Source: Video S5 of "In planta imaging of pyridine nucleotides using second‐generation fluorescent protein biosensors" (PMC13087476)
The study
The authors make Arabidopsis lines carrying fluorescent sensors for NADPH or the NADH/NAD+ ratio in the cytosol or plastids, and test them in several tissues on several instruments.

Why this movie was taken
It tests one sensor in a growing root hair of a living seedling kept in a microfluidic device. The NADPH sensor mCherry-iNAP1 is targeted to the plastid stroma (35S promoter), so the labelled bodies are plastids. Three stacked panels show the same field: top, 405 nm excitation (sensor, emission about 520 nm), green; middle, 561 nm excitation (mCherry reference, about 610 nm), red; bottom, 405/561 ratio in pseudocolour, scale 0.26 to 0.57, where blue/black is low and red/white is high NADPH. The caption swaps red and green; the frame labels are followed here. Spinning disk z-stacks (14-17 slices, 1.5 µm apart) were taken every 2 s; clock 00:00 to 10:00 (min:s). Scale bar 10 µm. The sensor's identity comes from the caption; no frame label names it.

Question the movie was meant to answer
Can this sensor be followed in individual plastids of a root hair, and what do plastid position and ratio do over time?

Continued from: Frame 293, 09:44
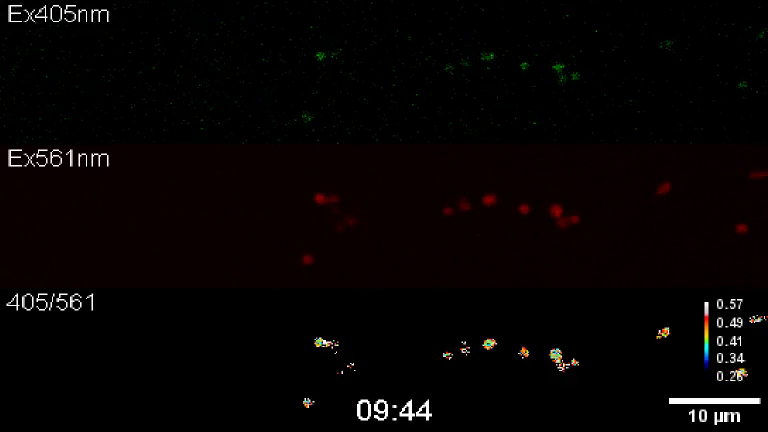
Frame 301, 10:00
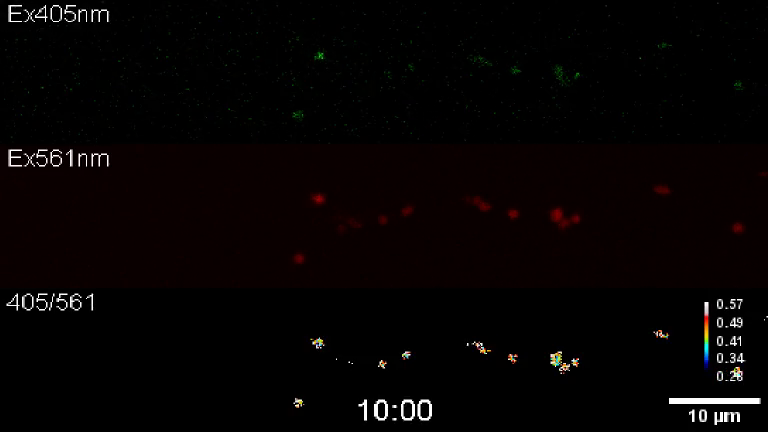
Transport toward the plastid-free end speeds up again, so the preceding lull was a pause rather than a lasting arrest. The two leading plastids of the upper row run 6–7 µm in tandem, starting slowly, peaking near 0.7 µm/s around 09:52, then slowing. They partly refill the gap behind the faint pair. Those behind move only about 1 µm the same way, and the tight trio stays parked. Myosin re-engagement on a shared actin cable would explain the paired run. The bright plastid's dim companion leaves, moving toward the faint pair or out of the imaged depth.

The row's brightest body resolves into at least two dimmer plastids after 09:46, then tightens again. Its intermediate ratio gives way to sparse, high pixels as the overlap opens, supporting intensity bias over a real NADPH rise.

Across ten minutes, mCherry lets many individual plastids be followed, except through overlaps and depth changes. Weak 405 nm signal limits ratio precision: no sustained NADPH change accompanies position or speed, but small changes could be missed.

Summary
A root hair carries its plastids through the cytoplasm while their stroma uses NADPH for biosynthesis and redox control. In other work, myosins move root hair organelles along actin (PMC2694364). Here plastids started, stopped and passed parked neighbours independently, which fits that mechanism, although neither protein is labelled.

At 00:00 about twenty plastids lay mostly along two tracks just inside the side walls, the foremost about 3 µm behind the apex. From the first minute they ran in opposite directions, and by 02:00 one reached about 1 µm/s and crossed between tracks. From 02:58 to 04:36, plastids near the apex made a loop-like circuit: toward it on the lower track, across, and away on the upper. Upper-track plastids crowded by 05:32, then left individually between 05:32 and 07:12. The turning region emptied by 08:28, traffic slowed until 09:44, and a paired run resumed before 10:00, when the foremost plastid was about 14 µm behind the apex. The faint 405 nm outline of the apex stayed within about 0.5 µm from the second minute on, so this hair was not measurably growing. No ratio change could be tied to these movements.

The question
Partly. Individual plastids can be followed in mCherry for tens of seconds to minutes (the run ending at 02:00, the crossings before 04:08, the lower-track run to 06:36), but overlaps and depth changes break identities. Positions changed continually and in both directions.

The ratio depended mainly on brightness: bright plastids read about 0.35–0.40 and dim ones about 0.48–0.50. Once brightness is allowed for, no clear dependence on distance from the apex remains; the fastest plastids read only about 0.02 lower, which a shift between the two exposures could produce. In the iNAP4 and SoNar movies too, dim plastids tend to read high, so this is probably a measurement bias. Ratios drift upward over ten minutes (median pixel about 0.46 to 0.51) while total mCherry signal falls by more than half and 405 nm signal by about 40%, partly as plastids leave the field. Faster fading of mCherry and the brightness bias could explain the drift, so neither a slow NADPH rise nor stable NADPH is proven. A treatment that shifts NADPH would be needed.

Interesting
First, plastids repeatedly turned from the lower to the upper track near the apex (03:22, 03:52, 04:36, 07:12). In other Arabidopsis root hairs, mitochondria turn around on circular actin bundles in the subapex (PMC3953408), so the same track may guide plastids. I am fairly sure of the repeated crossing, less of its cause, because one pair drifted back. Co-imaging Lifeact would test it.

Second, plastids jammed behind slow neighbours and then left one by one (05:32–07:12). Local obstruction, tethering or intermittent motor engagement could explain this. The crowding is clear, the mechanism a guess. Tracking plastids in myosin XI mutants, or after mild latrunculin treatment, would help separate these.

Third, the apex stood still, although the movie is captioned as root hair growth and wild-type hairs average more than 1 µm per minute (PMC3792037). Plastids came within 2 µm of the tip, then withdrew (08:28) and had not refilled the region by 10:00. The hair may be fully grown, when thick actin bundles reach the top (PMC11354352), or stalled by imaging or the device. I am confident that the apex hardly moved, but not why; tip growth did not cause the emptying, which leaves actin reorganisation, a vacuole moving forward or chance. Brightfield and tonoplast imaging, before and during illumination, in growing and arrested hairs, would tell.

